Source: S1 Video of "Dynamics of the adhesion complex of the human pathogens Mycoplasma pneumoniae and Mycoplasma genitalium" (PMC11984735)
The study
The authors examine how the surface adhesion complex of these small wall-less bacteria (proteins P1 and P40/P90 in M. pneumoniae) works in attachment and gliding, using protein structures, antibodies against the adhesins and adhesin mutants. The cells bind to sialylated oligosaccharides on a surface and can glide across it.

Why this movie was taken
It tests a mouse monoclonal antibody, P1/MCA4, raised against a fragment of P1, on live M. pneumoniae (strain M129 according to the methods) on a sialylated glass surface. The antibody is added to the medium at clock time 01:10, to a final 10 µg/mL; no gelatin is in the medium. Single panel, greyscale transmitted light, no fluorescent marker; the exact optical mode is not stated for this movie. The clock at top left shows real time (mm:ss), from 00:00 to 02:23, about 1 s per frame. No scale bar is given.

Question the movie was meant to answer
Does adding the antibody change the movement of the cells or their attachment to the surface, and if so, which cells and when?

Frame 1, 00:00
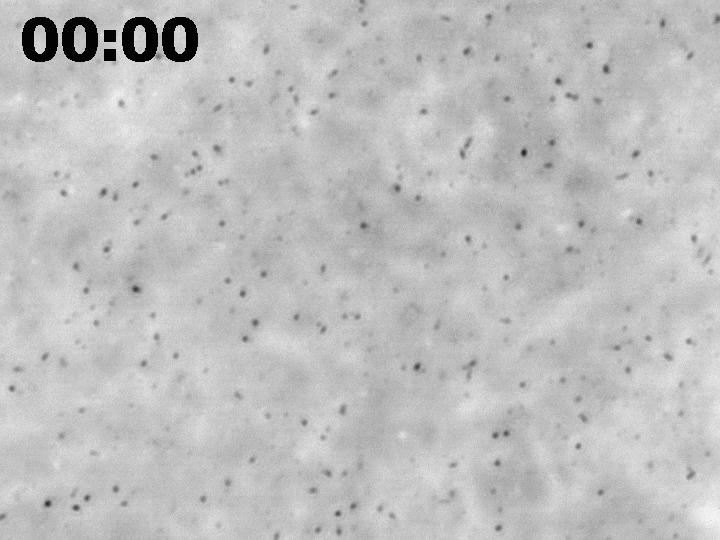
*Mycoplasma pneumoniae* is a tiny wall-less bacterium that holds onto its host through an attachment organelle at one cell pole. From other work, this organelle is studded with adhesion complexes of P1 and P40/P90, which bind sialylated oligosaccharides. The cell glides with the organelle in front, and the complexes are thought to grip, pull and release sugars repeatedly, driven by the cell's internal machinery. Gliding therefore needs both binding and timely release. An antibody on P1 could block new binding, so cells detach, or lock the complex in one state, so cells stall while still attached. It might also act only on complexes that are cycling, so gliding and stationary cells could respond differently.

Antibody arrives at 01:10, so this is the untreated baseline. Well over a hundred cells are spread over the sialylated glass, mostly singly, with some pairs and short rows that may be dividing cells or small aggregates. Many are sharp and lie in one focal plane, as expected of attached cells; fainter ones may be thinner or slightly off the surface. Some are elongated, but the organelle is not resolved, so their heading cannot be read. One frame cannot separate gliders from stationary cells; displacement over the next minute will.

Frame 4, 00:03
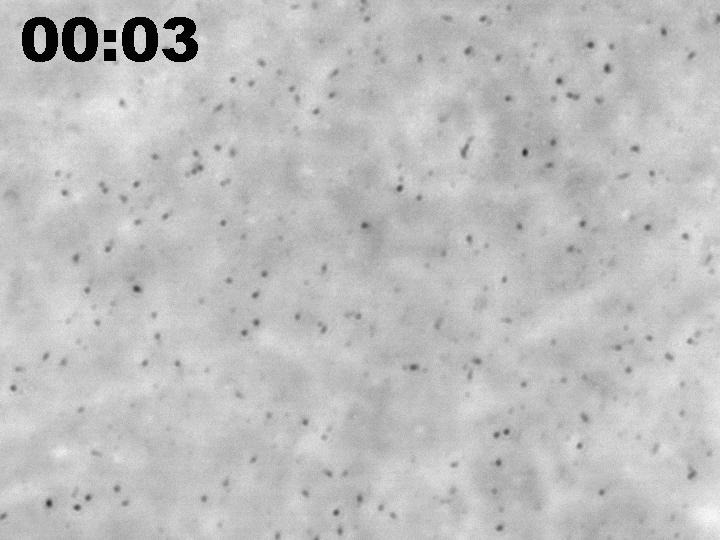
A subset of the cells is gliding while most stay anchored, so the untreated population already contains both kinds of cell that the antibody will meet. Over 3 s the gliders advance by about one cell length, mostly in steady steps, and neighbours head in different directions. Flow or stage drift would carry them together, so each is probably driven by its own cycling adhesion complexes. The stationary majority holds position through the same seconds, consistent with cells bound but not cycling productively, though slow gliders could be hidden among them.

Some of the pairs I suggested might be dividing are better read as chance contacts: one dark body resolves into two cells that part within about a second, far too fast for division. Two other cells, at mid-field, drop out of focus or vanish, probably by letting go of the glass. Some detachment therefore occurs without antibody, and any effect after 01:10 must exceed this background.

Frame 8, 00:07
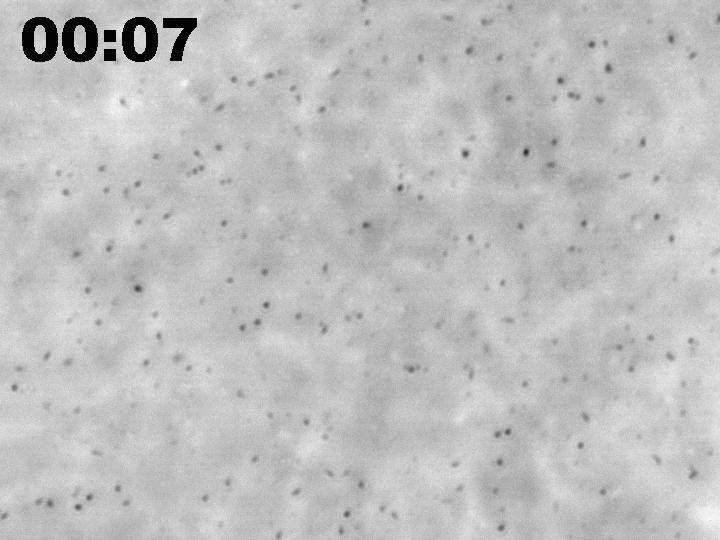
The gliders keep moving in this still untreated interval, which suggests that their adhesion complexes go on binding and releasing sugars without a long pause. One cell moves steadily away from a partner that stays put, another runs almost straight, and a third curves until it arrives beside a neighbour. Each covers about two cell lengths in 4 s. Turning while still advancing fits an attachment organelle that steers the cell from its leading pole, although the pole itself is not resolved. Most other cells remain anchored.

Attachment also fails in two ways. A sharp, stationary cell in the upper part of the field stays until 00:06 and is gone at 00:07, as if its last bonds gave way within a second. Another, beside a short row of cells, blurs and shifts irregularly before it is lost, perhaps swinging on a few remaining contacts. Being stationary therefore does not guarantee firm attachment, and stationary cells lost after antibody addition must be judged against this baseline.

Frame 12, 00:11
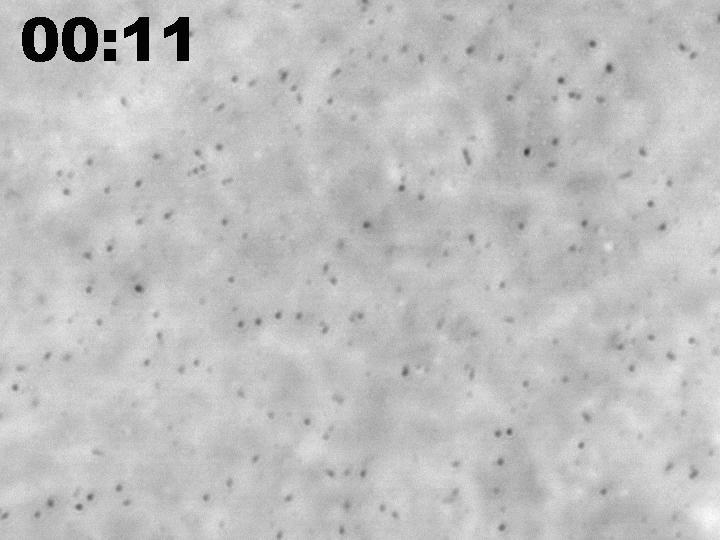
The untreated surface both loses and gains cells, so attachment here is an exchange with the medium rather than one-way loss. A stationary cell left of mid-field softens at 00:08 to 00:09 and is gone by 00:10, probably as its last contacts give way. Nearby, a blurred streak beside an elongated anchored cell at 00:08 resolves by 00:10 into a compact body that shifts about half a cell length away by 00:11. This is most simply a suspended cell being captured by sialylated sugars and starting to glide within a second or two. An antibody that blocks P1 could therefore reduce landings as well as increase losses.

Gliding continues at up to about two cell lengths in 4 s. One glider moves steadily into the gap between anchored cells, and another closes on its neighbour in the upper field until the two overlap. Conversely, a compact dark body near the upper middle lengthens into two parts within seconds, more likely overlapping cells sliding apart than division.

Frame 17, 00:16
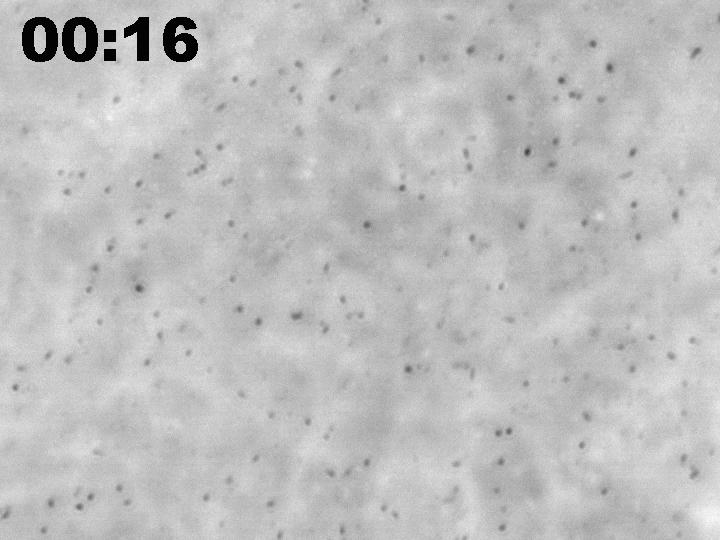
The untreated cells keep gliding independently, each apparently pulled by its own adhesion complexes. In the short row left of mid-field, one end cell turns out of line and leaves, its neighbour stays anchored, and the next cell glides steadily the other way until it merges in outline with a stationary partner at 00:15 to 00:16. That row, which I suggested might be dividing cells or an aggregate, is thus better read as separate cells.

Two more gliders further left advance without an obvious stop, one finishing beside a stationary pair. That pair stays in place, so contact neither dislodges nor drags it over these seconds. In the upper middle, an elongated body opens into two separate cells, more likely partners moving apart than fission.

The fastest gliders cover about two cell lengths in 5 s, close to the earlier pace, so binding and release probably continue unhindered. Before antibody, motility looks stable and attachment largely holds, giving a firmer baseline for judging stalling or detachment after 01:10.

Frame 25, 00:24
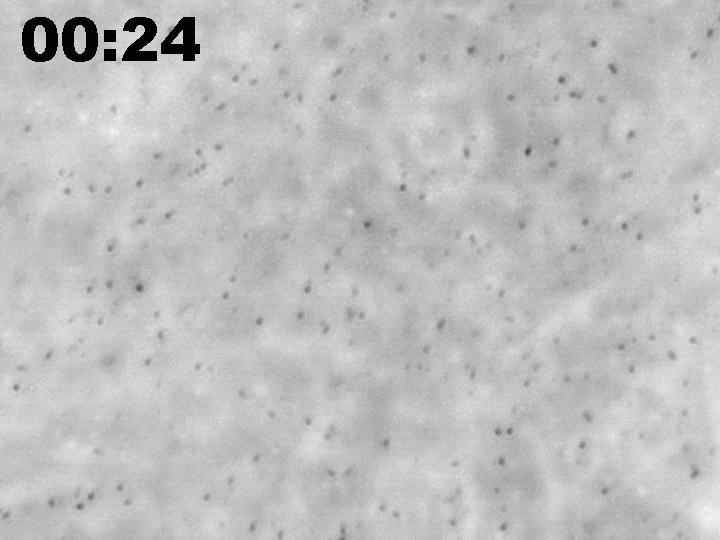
The adhesion complexes still carry cells across the glass without blocked release: the fastest gliders cover roughly three to four cell lengths in 7 to 8 s, matching the earlier pace. Below the left-hand row, two overlapping cells merge into one dark body at 00:17. One then glides steadily away while its partner stays anchored, so close contact between cells neither traps the mover nor pulls the anchored cell loose. A touching pair near the upper right edge also ends up as two separate cells.

Gliding cells can lose their grip too. One left of mid-field creeps toward a faint neighbour until 00:21 and is gone by 00:23, while the neighbour remains. Perhaps too few complexes rebound after release, although lifting out of focus by another route cannot be excluded. The untreated baseline therefore includes losses of both moving and stationary cells. Many anchored cells, including the close pair in the lower field, have not moved, which argues against flow or stage drift.

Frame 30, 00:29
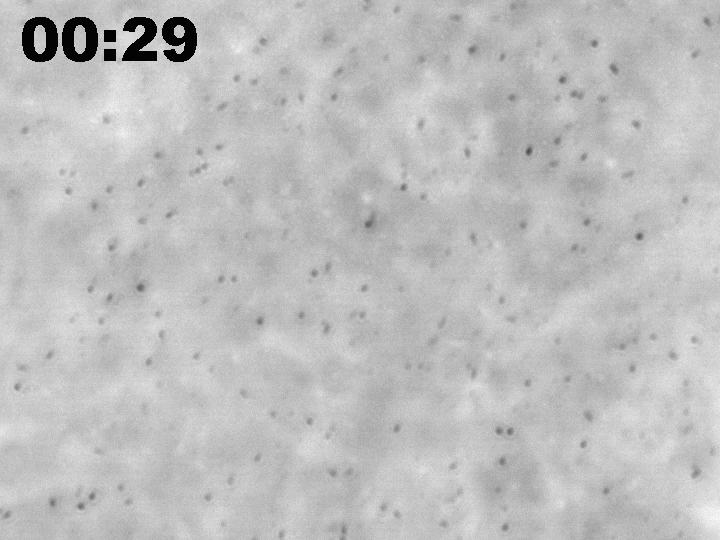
The untreated gliders keep cycling their adhesion complexes at an unchanged pace. Left of mid-field, two cells each advance about two cell lengths in 5 s in near-even steps: one draws alongside a stationary neighbour, the other closes on an elongated cell. A third leaves its neighbour in the left-hand group and heads almost the opposite way. These even steps, with no visible stop, suggest that bonds release about as readily as they form.

A glider right of centre reaches an anchored neighbour, and the two become one darker outline by 00:29. This should be read as overlap, not detachment of one cell, because the approach is continuous. Such merging would lower a simple cell count, so losses after antibody must be judged by following individual cells.

The anchored short row and the close pair in the lower field hold position. In the upper right, a cell absent through 00:26 is sharp at 00:27 and still there at 00:29. It probably landed from the medium, because no glider leads up to it.

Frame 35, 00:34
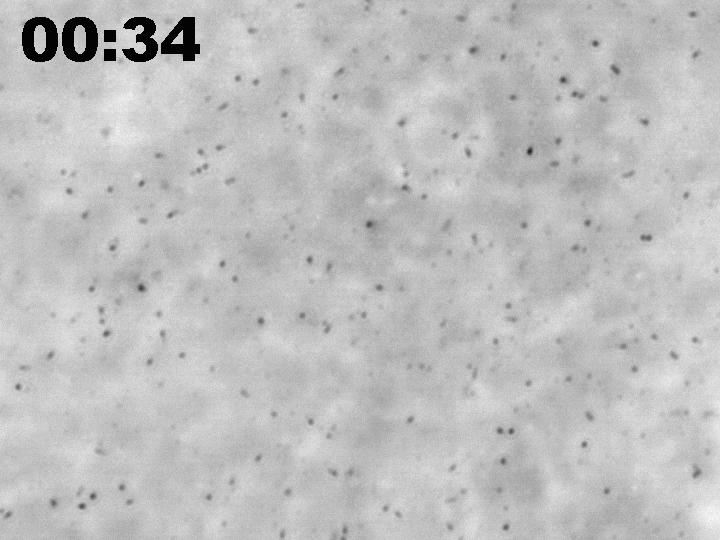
The untreated gliders go on cycling their adhesion complexes at the same pace, and meeting a neighbour does not stop them. Left of mid-field, two cells that were beside stationary partners move past them by about two cell lengths in 5 s, while the partners hold still. Other gliders nearby and in the lower field head in different directions, and one in the upper middle covers slightly more ground. Bonds are therefore still probably being released as readily as they form, and cell-to-cell adhesion looks too weak to hold a moving cell.

On the right, one dark body opens into two touching cells, again more likely overlapping cells sliding apart than division. A partner overlapping the dark cell at mid-field is no longer distinct by 00:31, and whether it detached or slid over its neighbour is unclear. Nearly all cells fade together at 00:30 and return at 00:31, a focus change rather than mass detachment. The short row and lower close pair remain anchored.

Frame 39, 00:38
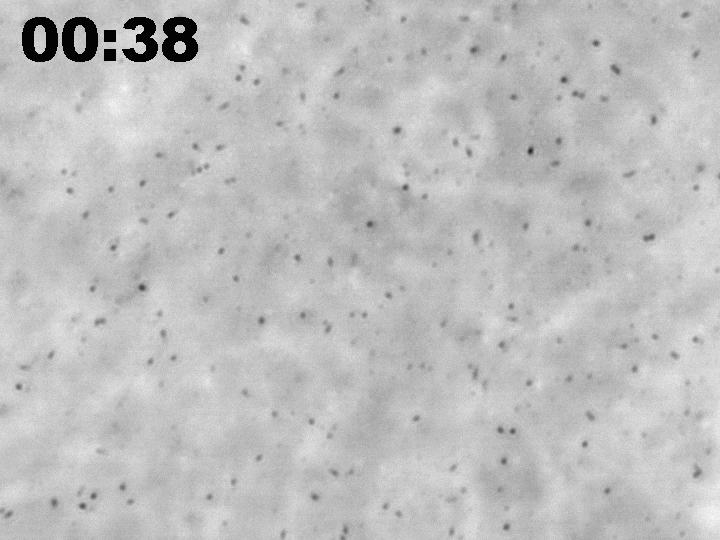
The untreated cells go on cycling their adhesion complexes, and the surface still takes up new cells. Beside an anchored pair in the upper left, a sharp cell absent through 00:35 appears at 00:36 and stays through 00:38, shifting slightly away from its neighbour. It probably landed by binding sialylated sugars, and may begin gliding within seconds, so new bonds could be put to work quickly.

Near mid-field, three gliders advance about two cell lengths in 4 s, each in a different direction and without a clear stop. A fourth curves in the upper left, and another continues away from the short anchored row. This steady pace again points to unhindered release.

Just above mid-field, a cell fades at 00:35, returns slightly displaced at 00:36, is nearly lost at 00:37 and is sharp again at 00:38. It may be loosely tethered and bobbing, though focus changes could contribute; a one-frame disappearance therefore should not be counted as detachment. The close pair in the lower field stays anchored.

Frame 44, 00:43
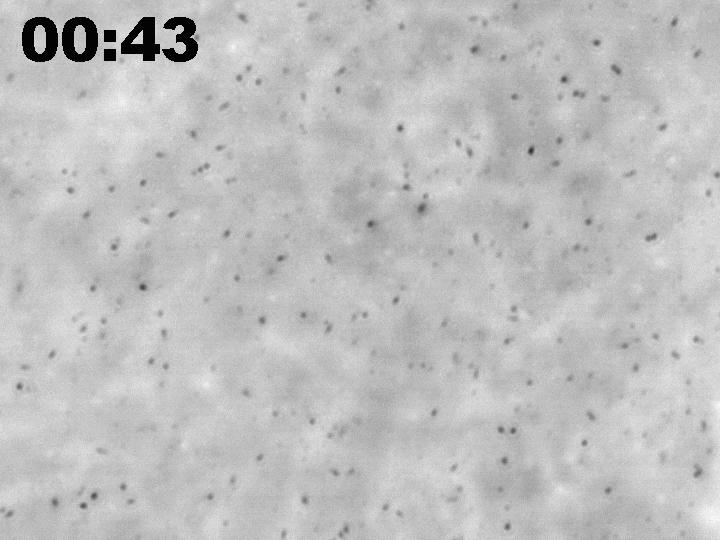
The untreated cells keep gliding on steadily cycling adhesion complexes, with the antibody still 27 s away. Left of mid-field, two cells advance about two cell lengths in 5 s in near-even steps, on different headings. A third moves farther from the anchored three-cell row, and one in the lower middle covers a similar distance. This matches the earlier pace and suggests that release still keeps up with binding.

Attachment turns over as well. An elongated cell in the upper left, nearly stationary from 00:38, fades at 00:42 and is lost by 00:43, probably by detaching. Just above mid-field, a dark, slightly blurred body appears at 00:42 near two existing cells. It may be a suspended cell being captured, or a partner that let go of the neighbouring cell, which now looks fainter, and rebound nearby; its origin is not resolved. The anchored row and lower close pair hold firm.

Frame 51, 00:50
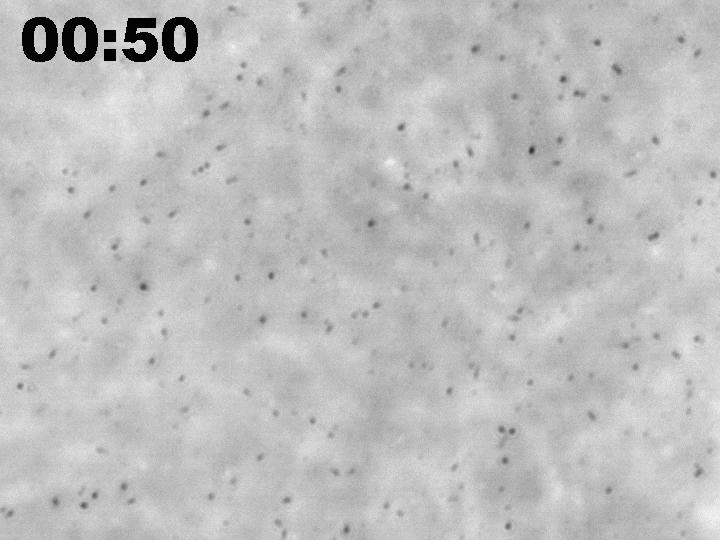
The untreated gliders still turn over their adhesion complexes at the earlier pace, with antibody 20 s away: the faster ones cover about three cell lengths in 7 s. Left of mid-field, one moves almost straight. Two others, one below the anchored three-cell row and one near an elongated stationary cell in the upper left, bend their paths without stopping. This fits continued pulling while the leading pole changes direction. Another, in the upper middle, leaves its stationary neighbour, which does not follow.

The dark, blurred body that appeared just above mid-field at 00:42 is gone by 00:44, while the small cell beside it stays and looks distinct again. It was therefore not a lasting capture, and more likely a suspended cell that passed over the glass or bound too weakly to stay. Arrivals should be counted as landings only if they persist.

The three-cell row and the lower close pair remain anchored, so there is still no sign of general stalling or mass release.

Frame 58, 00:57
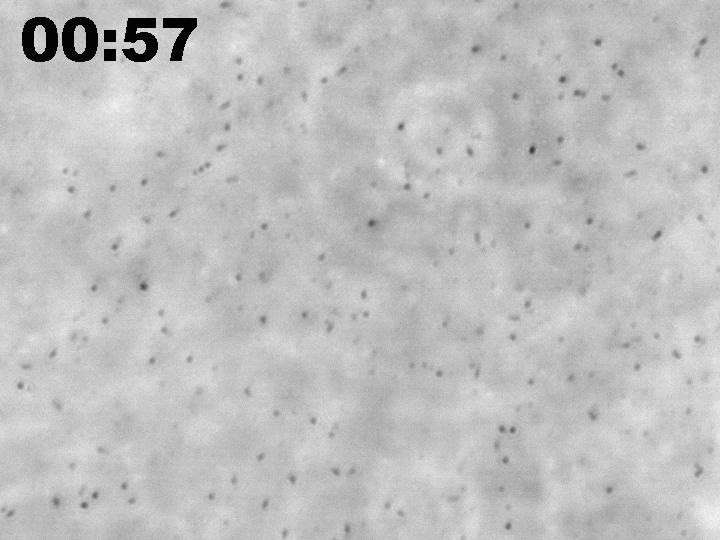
The untreated cells are still gliding freely 13 s before antibody, and they can steer sharply while their adhesion complexes keep cycling. Just left of mid-field, one cell runs out by more than a cell length, swings around from about 00:54 and heads back, ending close to where it began. This fits the leading organelle turning and pulling the body after it. Because the start and end points nearly coincide, such a glider would look stationary, so stalling after antibody has to be judged from paths rather than net displacement.

In the upper left, another cell slides past an elongated anchored neighbour and then bends away, covering about three cell lengths in 7 s, the earlier pace. Near mid-field, one glider curves off from two cells that stay put.

A dark cell left of mid-field creeps slowly, then blurs at 00:57; its grip may be loosening, but loss is not yet established. The anchored row and lower close pair still hold.

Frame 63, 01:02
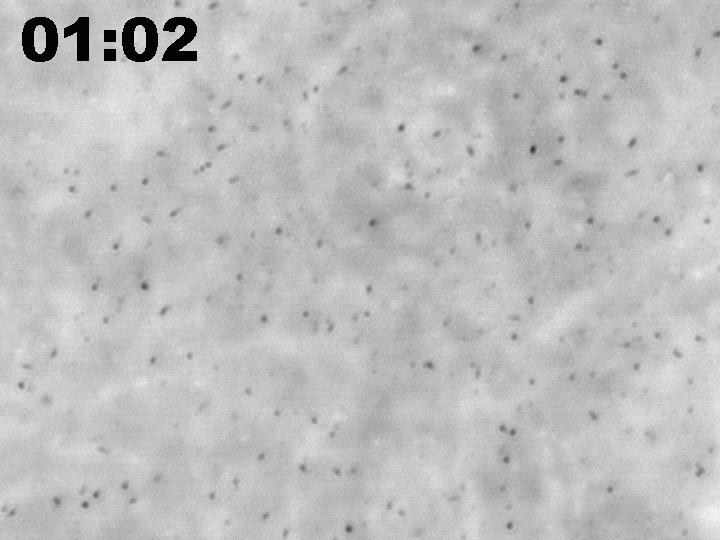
The untreated gliders are still cycling their adhesion complexes at the baseline pace, 8 s before antibody. In the upper left, one cell pulls away from the anchored cells near the three-cell row. Another, left of mid-field, heads almost the opposite way. Each covers about two cell lengths in 5 s, in even steps.

The blurred cell left of mid-field with the suspected loosening grip now appears to be lost: it shifts irregularly, darkens briefly at 01:00 and is gone from its place by 01:01. A blurred body nearby at 01:02 could be the same cell drifting in the medium, but its identity is unproven. Beside the dark mid-field cell, a visitor appears at 00:59 and does not persist, probably a failed landing.

Two gliders, one in the left half and one in the lower middle, reach neighbours and merge with them in outline. On the right, one elongated body opens into two separate cells, again too fast for division. The anchored row and lower close pair still hold.

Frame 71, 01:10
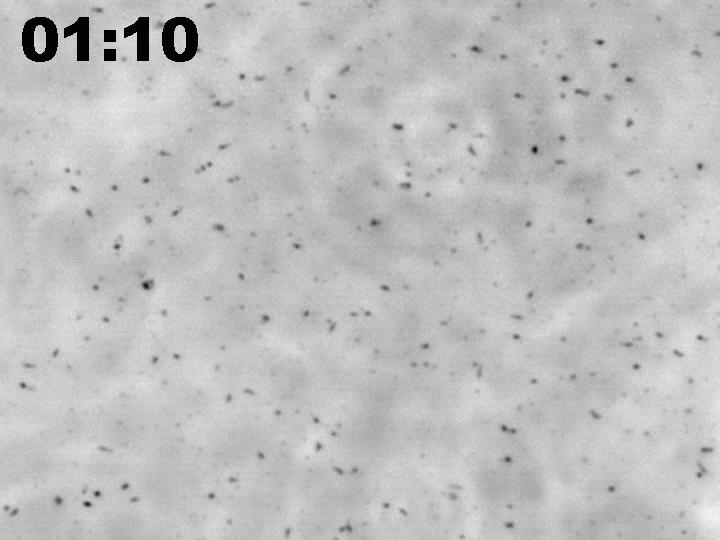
The gliders still cycle their adhesion complexes at full pace up to 01:09, so the last baseline holds until the antibody arrives. In the upper left, a glider leaves its anchored neighbour. Another closes on an elongated stationary cell until they touch at 01:09 to 01:10, and near mid-field one bends its path while still advancing. Left of mid-field, an elongated body opens into two cells by 01:05; one glides to a dark anchored cell and merges with its outline by 01:09, while its partner stays.

At 01:09 the restless background of out-of-focus bodies abruptly stills, and nearly all attached cells sharpen. Suspended cells have probably been swept away or diluted as medium carrying the antibody came in, so the addition seems to be under way by 01:09. Faint cells that sharpen now should not be counted as landings. The gliders' steps shorten slightly in the final second, too briefly to assign a cause.

The three-cell row holds, but one of the lower close pair pales at 01:10 and may be letting go.

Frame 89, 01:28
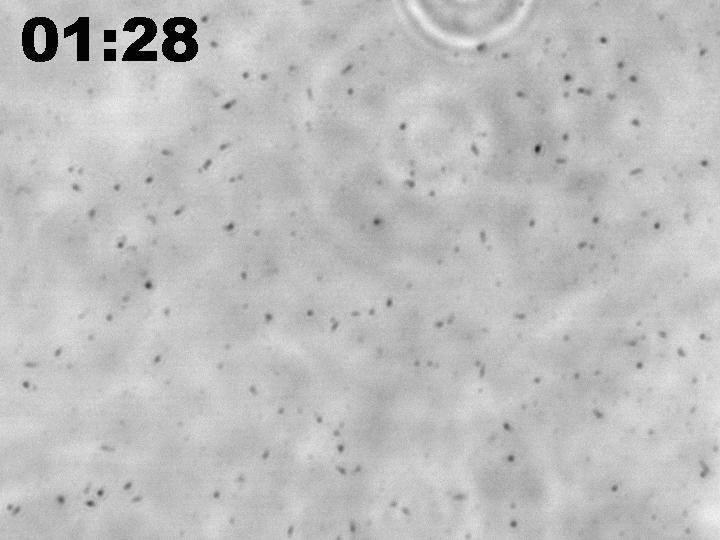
The antibody now hinders cycling P1 complexes, probably directly: the same cells that glided at nearly half a cell length per second until 01:09 fall to about a third of that speed by 01:13, nearly in unison, and a few almost stop. They creep on while still attached, so slowing comes before release. From other work, anti-P1 monoclonals also slow gliding and eventually remove gliders [PMC4923136].

Detachment follows cell by cell. Of thirteen gliders followed across the addition, six are gone by 01:28, mostly between 01:21 and 01:26. One that emerges from behind a dark anchored cell is lost at 01:21, leaving its partner in place. Most stationary cells stay, but one left of mid-field and one of the lower close pair disappear by 01:11, during the exchange itself. Two members of the three-cell row close up near 01:26; the third remains beside them.

P1/MCA4 may jam the binding-release cycle, prevent rebinding, or both. The change of medium coincides with the slowing, so a contribution from it cannot be excluded.

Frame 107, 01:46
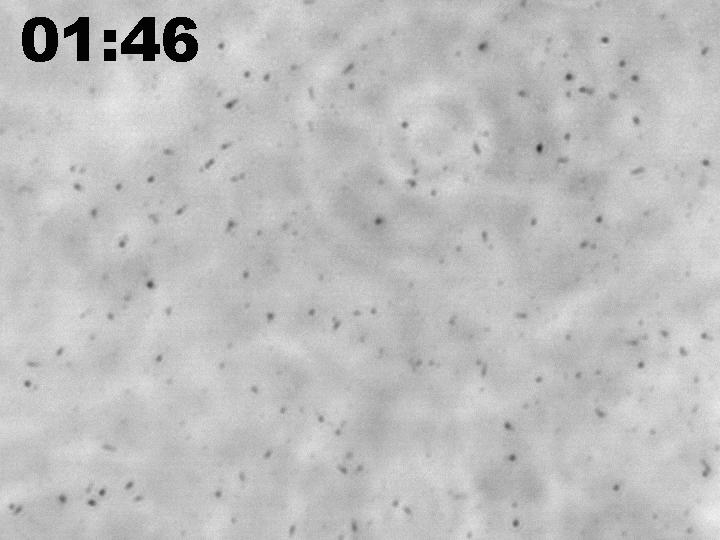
Gliding has nearly stopped across the population 36 s after antibody addition, mainly because the slowed gliders are letting go, while the anchored cells stay. Neighbours shift together by less than a cell length, which is stage drift; beyond that, only a few survivors of the gliding group still creep.

The losses fall mostly on those same cells. The dark cell at the end of the mid-field row, a glider before the addition, blurs at 01:35 and is gone by 01:39, while its two neighbours hold. Another former glider in the right half is lost by 01:36, and one in the lower middle creeps a further cell length or more before it blurs at 01:45. By 01:46 ten of the thirteen gliders followed have gone. Blurring just before loss suggests a cell lifting off the glass on its last contacts. One stationary cell in the upper right half also leaves by 01:36, so the anchored class is not wholly exempt.

This fits P1/MCA4 disabling complexes that open and close while sparing long-lived bonds. The loosely tethered cell left of mid-field still pivots in place.

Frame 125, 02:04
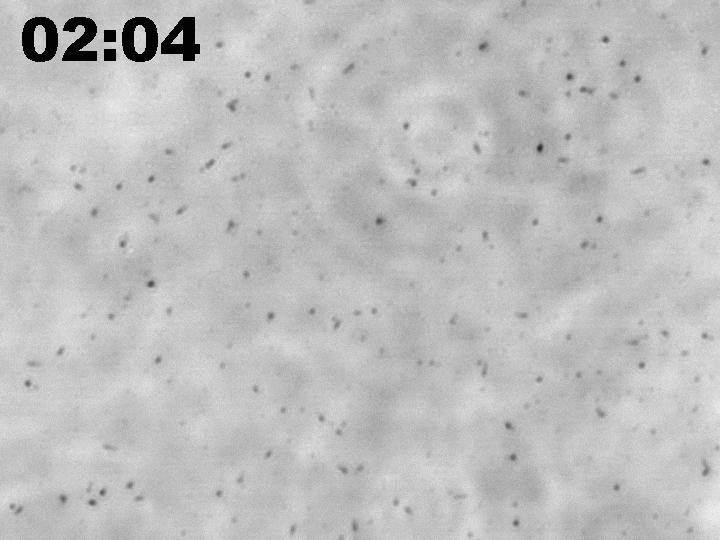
With antibody present for 54 s, almost no cell is gliding, because nearly all the cells that moved before have now left the glass. Most cells, including the three-cell row and the one remaining cell of the lower close pair, keep their positions over 18 s, enough for a baseline glider to travel several cell lengths.

Loss continues at a lower rate and still takes former gliders. One beside an elongated neighbour in the upper middle blurs and goes at 01:49. Another in the upper right, which had halted soon after the addition, blurs from about 01:59 and is gone by 02:04. Twelve of the thirteen gliders followed are now lost, while their neighbours hold, so flow is an unlikely cause. No new cell clearly lands and stays, but the medium has held few visible suspended cells since 01:09, so this says little about blocked capture.

The probable exception is in the upper left. The glider that met an elongated cell at 01:10 seems never to have left, and around 01:58 to 02:01 it swings out as a side lobe, perhaps pivoting on remaining contacts.

